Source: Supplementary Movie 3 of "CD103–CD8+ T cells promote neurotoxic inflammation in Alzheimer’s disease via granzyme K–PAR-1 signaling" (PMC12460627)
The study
The authors examine CD8+ T cells in the brain in Alzheimer's disease, using the 3xTg-AD mouse (amyloid and tau pathology) and human material, and test whether granzyme K (GrK), a protease made by some of these cells, acts on neurons through the receptor PAR-1.

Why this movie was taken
It belongs to a set of three: untreated neurons, GrK 150 nM, and GrK 150 nM plus the PAR-1 inhibitor SCH79797 at 100 nM (this one). Primary hippocampal neurons from newborn 3xTg-AD mice, cultured about two weeks, were loaded with a red calcium dye (Biotracker 609 Red Ca2+ AM); red reports intracellular calcium. Grey is a transmitted-light view. Single panel, wide-field, 20x objective. Images were taken every 10 min for 5 h; the printed clock runs 0:00 to 300:01 (apparently min:s). The scale bar is unlabelled; it is 20 µm in the related figure.

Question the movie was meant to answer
What happens to calcium signal in neurons over 5 h with GrK when PAR-1 inhibitor is present?

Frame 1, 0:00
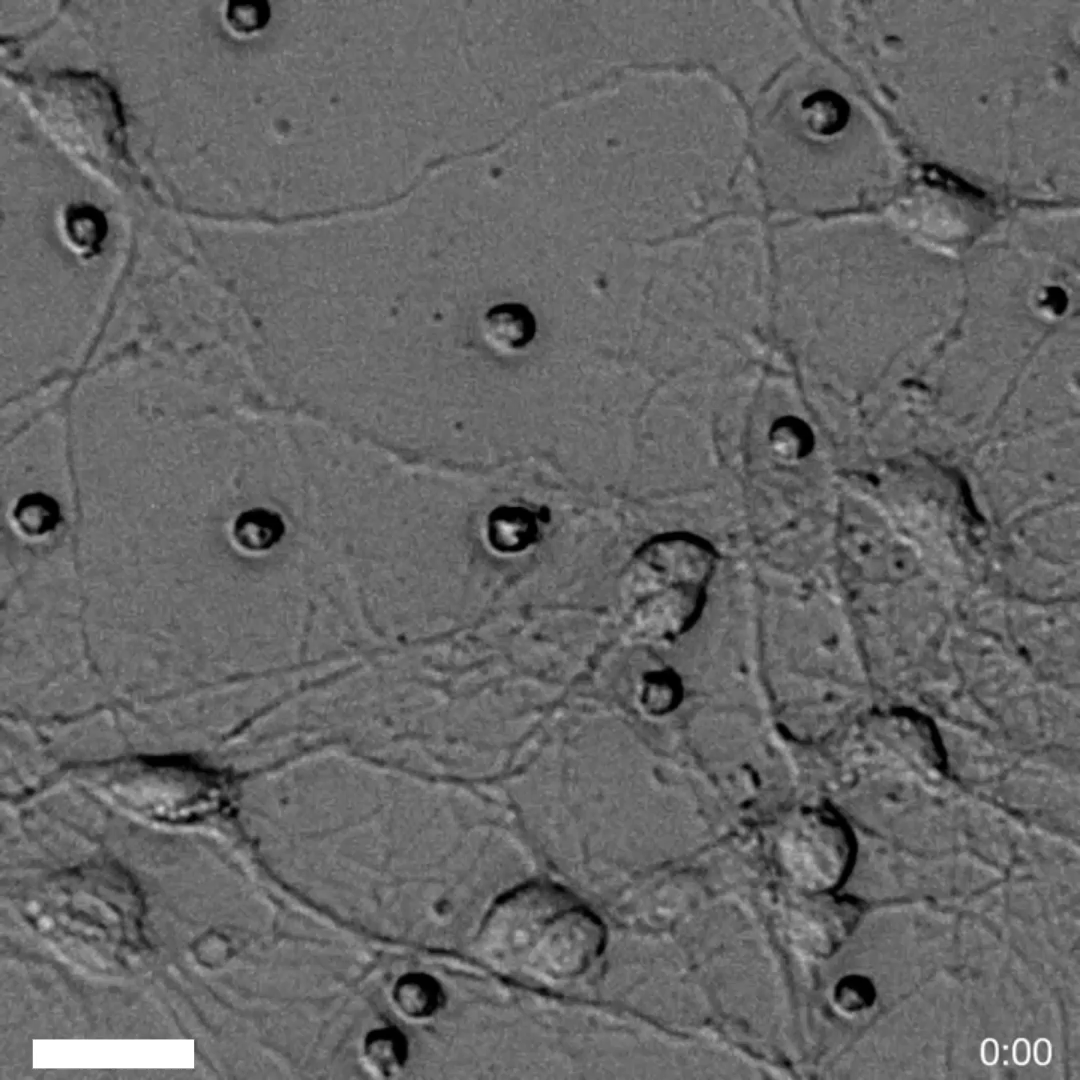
This is a sparse network of two-week-old hippocampal neurons from 3xTg-AD mice. Neurons with compact, raised cell bodies send out long, thin processes that cross and bundle with their neighbours', especially in the crowded cluster where cells lie close together. A flatter cell there, with an oval nucleus and dark nucleoli, may be a glial cell, but no marker confirms this.

Resting neurons generally hold cytosolic calcium near 100 nM by pumping it out of the cell and into the ER. In other systems, proteases cut PAR-1's outer end, exposing a tethered ligand that activates the receptor; coupling through Gq, phospholipase C and IP3 can then release ER calcium. The experiment asks whether blocking PAR-1 with SCH79797 prevents a GrK-driven rise. Sampling every 10 minutes can reveal sustained calcium loading but will miss most brief spikes.

At the start, no cell shows visible Biotracker signal, consistent with low resting calcium, although the display threshold could hide a dim baseline. Several neurons keep tapered cell bodies and continuous processes, so the network looks largely intact. A few rounded cells with coarse or compartmented interiors may already be stressed, and the small, isolated, refractile spheres are probably dead cells or remnants from culture.

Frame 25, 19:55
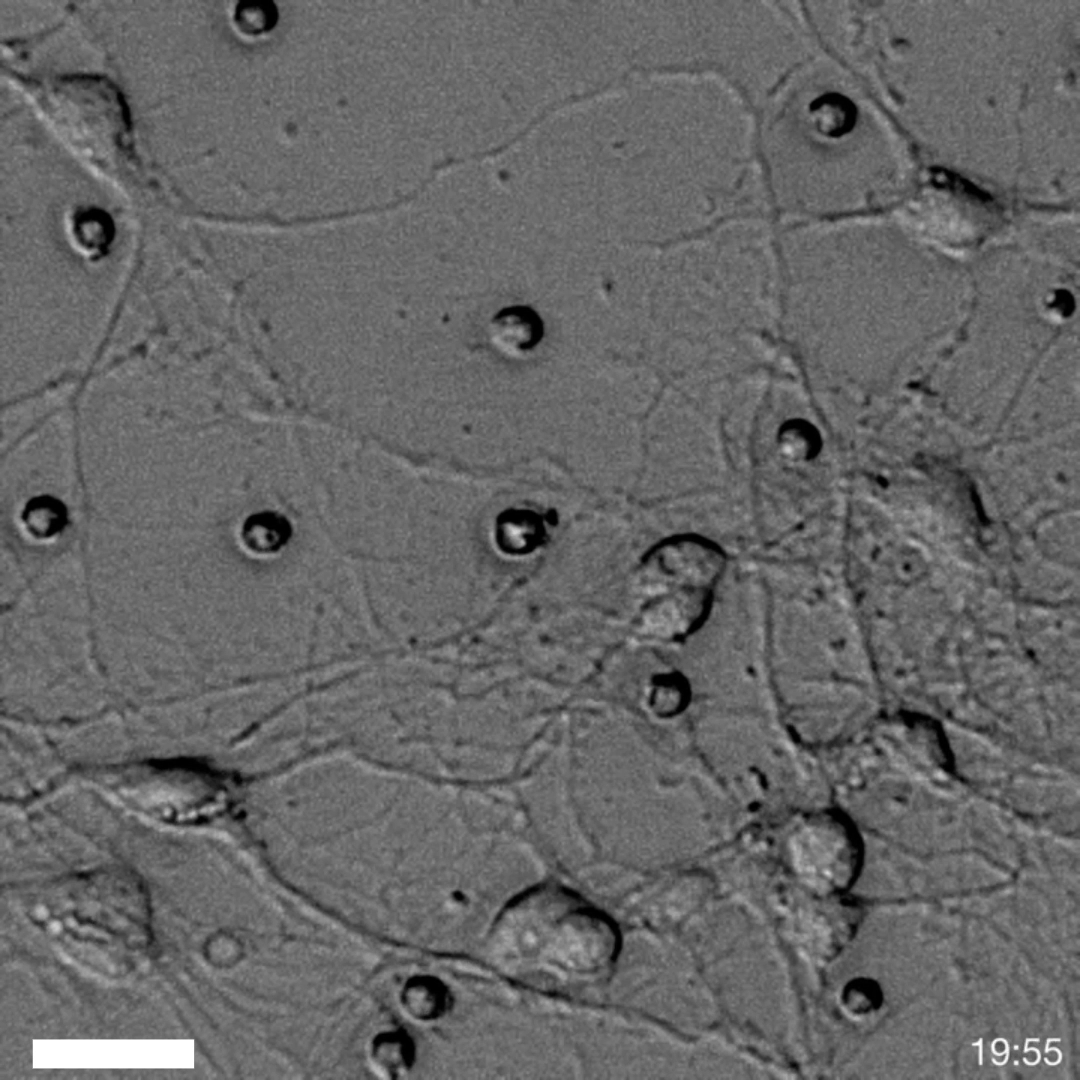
The neurons show no sustained calcium loading in the first 20 minutes: Biotracker signal remains below visibility in every cell body and process. That fits intact calcium clearance with PAR-1 blocked, but it cannot yet credit SCH79797, because a slower GrK response might not have begun and 10-minute sampling could miss brief transients.

Cell shape does change locally. In the crowded cluster, the upper raised cell body loses about a fifth of its thick, sharply refracting edge, while the dark-edged raised cell lower down keeps its own. The upper cell is probably flattening as its cytoskeleton and adhesion change; a focus shift is less likely to explain a loss in only one of two neighbours. The large compartmented cell bulges further on one side, possibly through swelling or local blebbing, which strengthens the earlier suspicion of stress.

A thin, straight band, only faint at the start, now stands out across the open space beside this cell. It is probably an existing process or the edge of a flat glial sheet coming into relief. The main process network stays connected, so there is no widespread degeneration.

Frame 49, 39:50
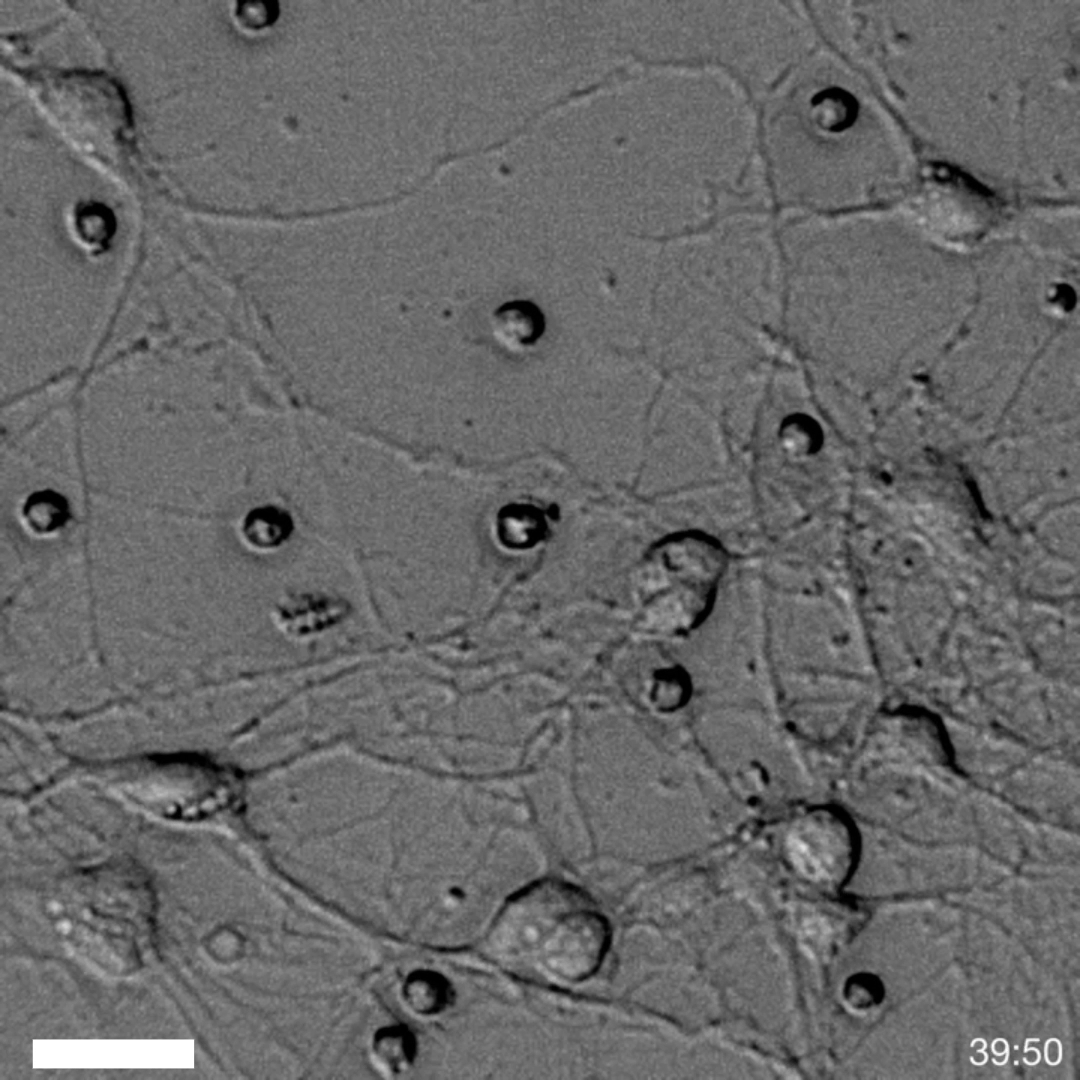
The neurons still show no calcium loading at 40 minutes: Biotracker stays below visibility in every cell body and process, so pumps and ER uptake are probably keeping pace with any entry or release. This is what PAR-1 blockade predicts, but a slow GrK response could still lie ahead.

The cells keep remodelling without visible calcium signal. The large compartmented cell draws in its side bulge, and its notched outline becomes smoother. That reversal weakens my earlier reading of progressive swelling; a bleb retracted by the actomyosin cortex, or a turning cell, now fits better. In the crowded cluster, the upper raised cell broadens while a row of beads beside it disappears, perhaps because vesicles or varicosities moved or were absorbed. The granular cell at the cluster's base becomes smaller and more angular, so local stress remains possible there.

The long neurites stay continuous, and the straight band near the compartmented cell persists without clear further advance, favouring an established process or sheet edge over rapid outgrowth.

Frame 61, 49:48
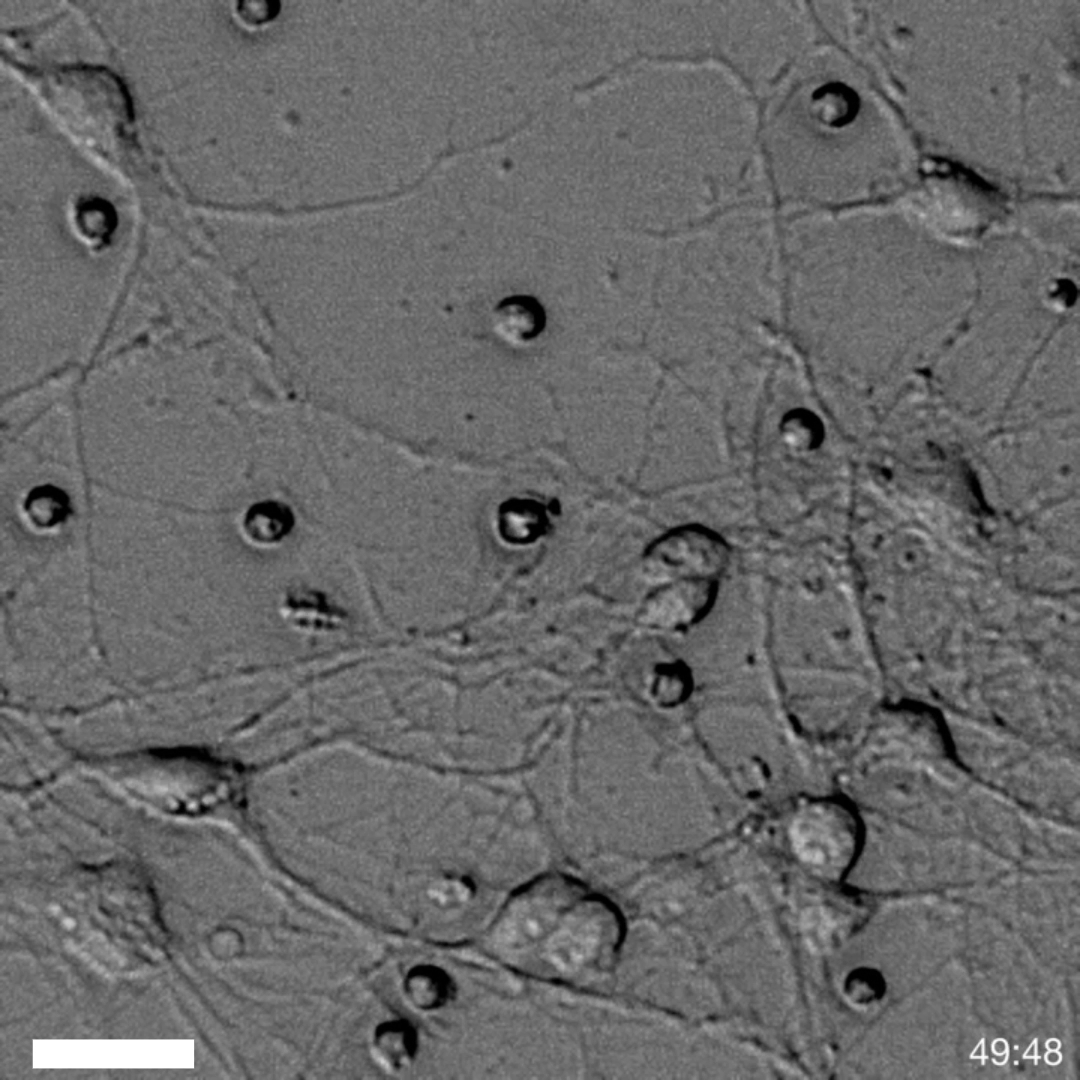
The neurons still hold calcium below visible Biotracker levels at 50 minutes, in cell bodies and processes alike. The delay remains compatible with PAR-1 blockade, although a late response is not excluded.

Meanwhile, the cells keep changing shape. The large compartmented cell pushes its side out again and regains a notch between its lobes, so its surface appears to expand and retract repeatedly; actomyosin-driven blebbing, or two closely apposed cells shifting, fits better than steady swelling. The two-lobed cell near the middle of the network also develops a deeper cleft. Beside the large cell, a granular body settles next to a tiny dark one that was already there, which favours drifting debris over a swelling process fragment.

One thin neurite crossing open space loses visible continuity partway along its length. It may have thinned or broken under tension, though part of it could have lifted out of focus. The thicker processes remain intact, so this is local change without widespread degeneration, and without visible calcium loading.

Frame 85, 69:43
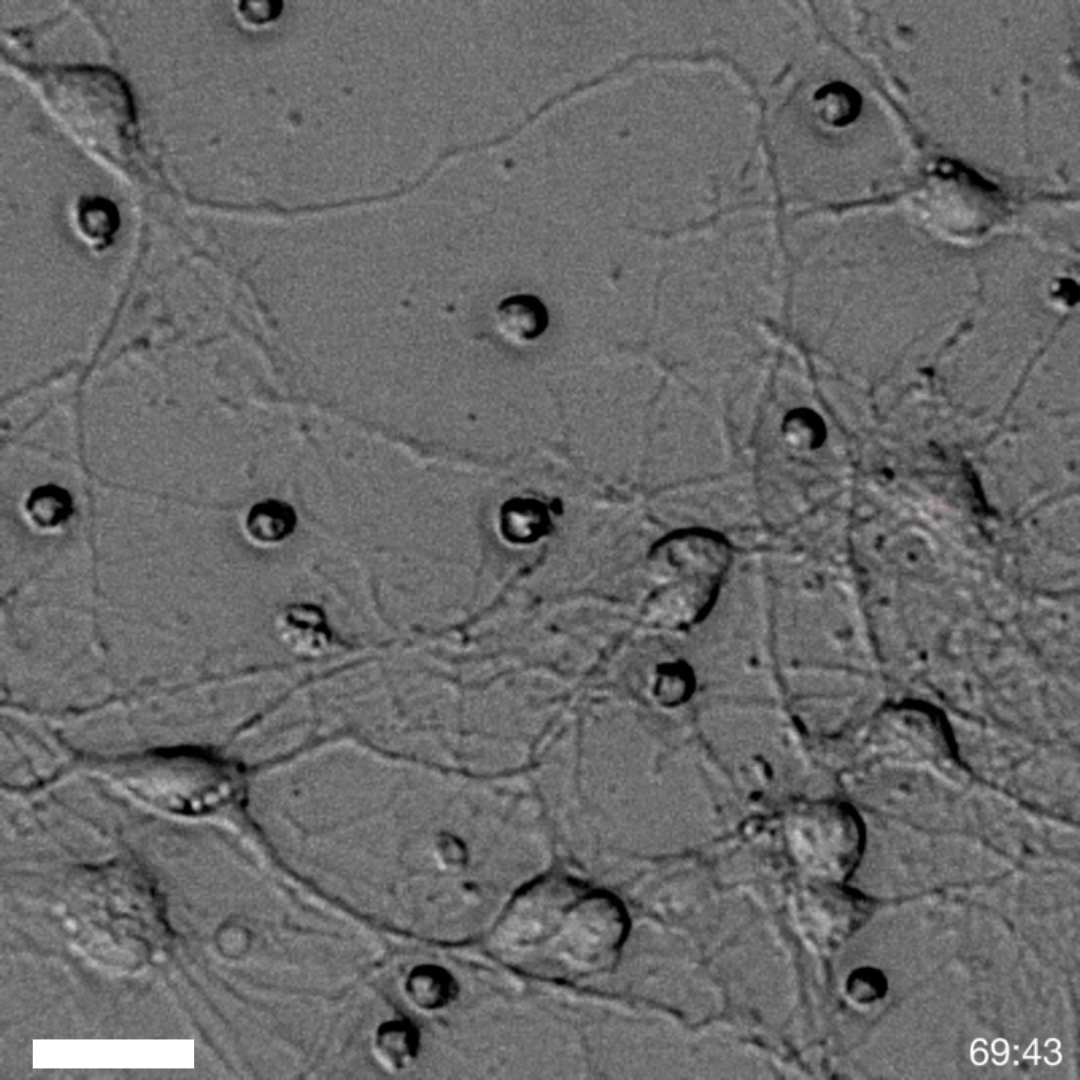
One cell region in the crowded cluster may be starting to hold more calcium: inside the dark-edged upper raised cell body, Biotracker signal becomes barely visible at about 61 minutes. This is a single acquisition, still on display at 69:43, so its persistence is not yet tested. It is so weak that it could be a baseline crossing the display threshold, and the owner could be that neuron or flat glia beneath it. All other cells stay below visibility, so there is no network-wide loading, consistent with PAR-1 blockade.

The beaded neurite that already linked the central two-lobed cell to the network below looks straighter and more continuous around 61 minutes. Existing processes probably tightened or zippered together, or came better into focus; nothing here requires new outgrowth.

The thin neurite I suggested might have broken is continuous again, favouring a temporary lift out of focus. The granular body beside the large compartmented cell shifts a few micrometres and shrinks, as loose debris would.

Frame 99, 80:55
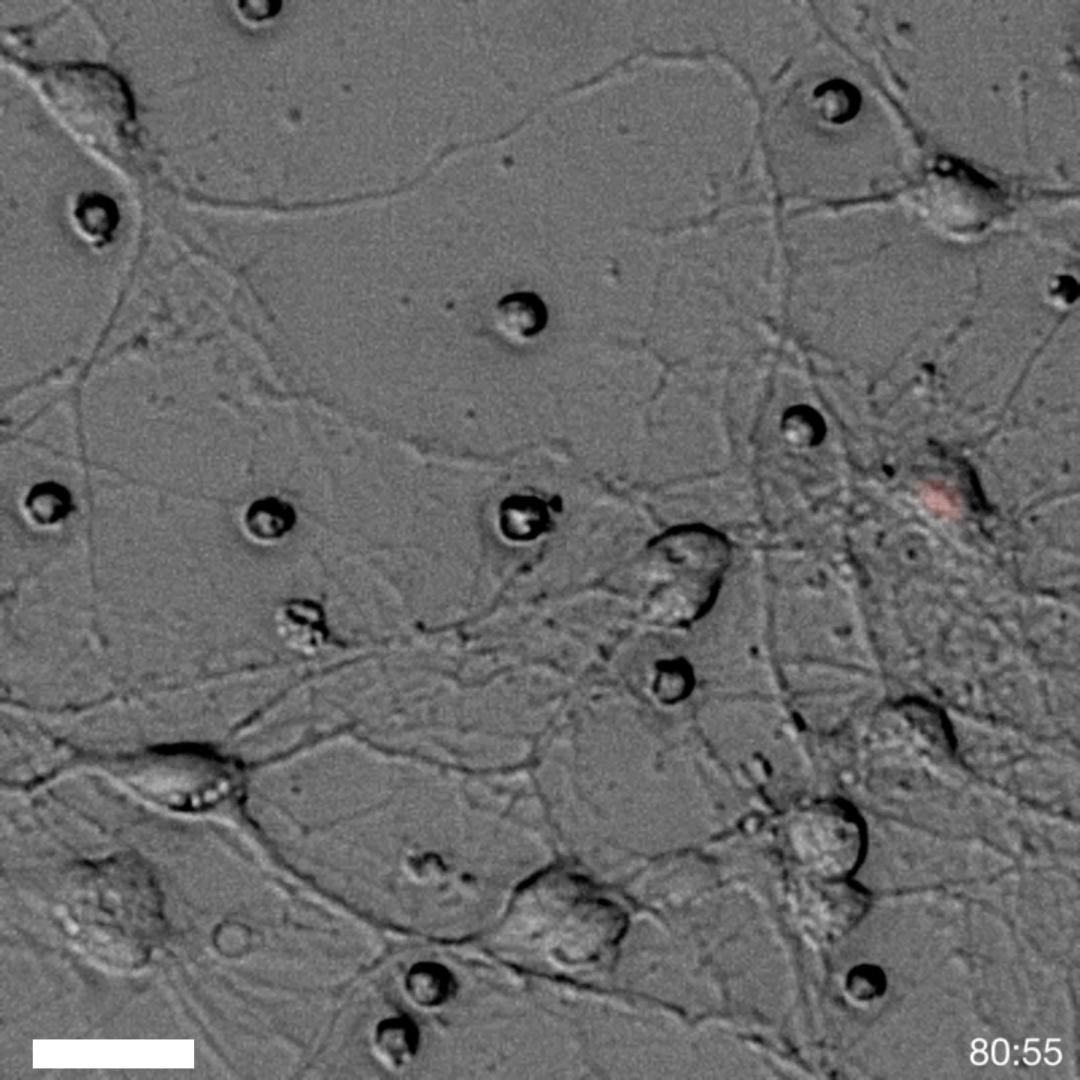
One cell in the crowded cluster is now loading calcium. The faint Biotracker signal I thought might be baseline strengthens at 70:58 and again at 80:55, so it has risen over three successive acquisitions and a real, sustained rise fits better than a brief spike. It fills a patch about 5 µm wide inside the curved edge of the upper raised cell body, apart from the nucleus of the flat cell below, which favours the raised cell as its owner. Calcium may be pooling near its nucleus or ER, though AM dyes can also collect in organelles.

Every other cell stays below visibility, so the rise is not spreading through the network. This cell may be failing on its own, or PAR-1 block may be incomplete; SCH79797 can also harm other cell types independently of PAR-1.

The large compartmented cell loses the cleft between its lobes, then narrows on one side without visible calcium, continuing its reversible reshaping. The granular body beside it breaks into a few dark fragments, which favours debris.

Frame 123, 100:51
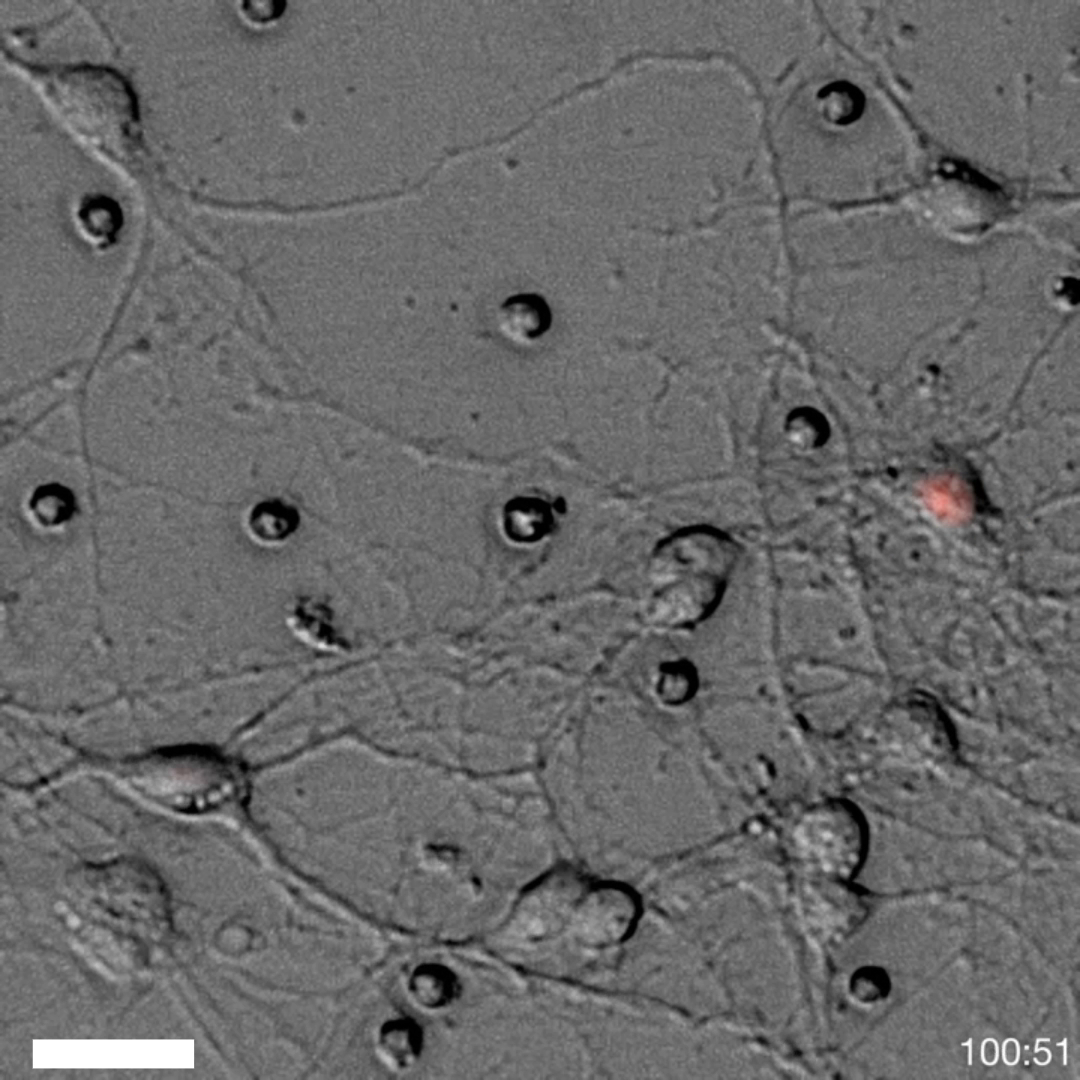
The raised neuron in the crowded cluster keeps accumulating calcium. Its Biotracker patch brightens by 90:53 and again at 100:51, and widens slightly to about 6 to 7 µm. A climb over more than 30 minutes without recovery suggests that entry or store release is outpacing its pumps, though dye build-up in an organelle could add to the signal.

A second cell may be starting to follow: the spindle-shaped neuron across the network first shows a faint trace in its cell body at 100:51. It is distant from the first, with no visible signal in the processes between them, so independent onset is likelier than a spreading wave. One weak time point could still be a threshold crossing. Most cells stay below visibility, so any PAR-1 protection is broad but perhaps incomplete.

The large compartmented cell regains its cleft by 90:53, and two rounded, sharply bounded lobes persist. This now favours two apposed cells over blebbing; neither shows visible calcium loading.

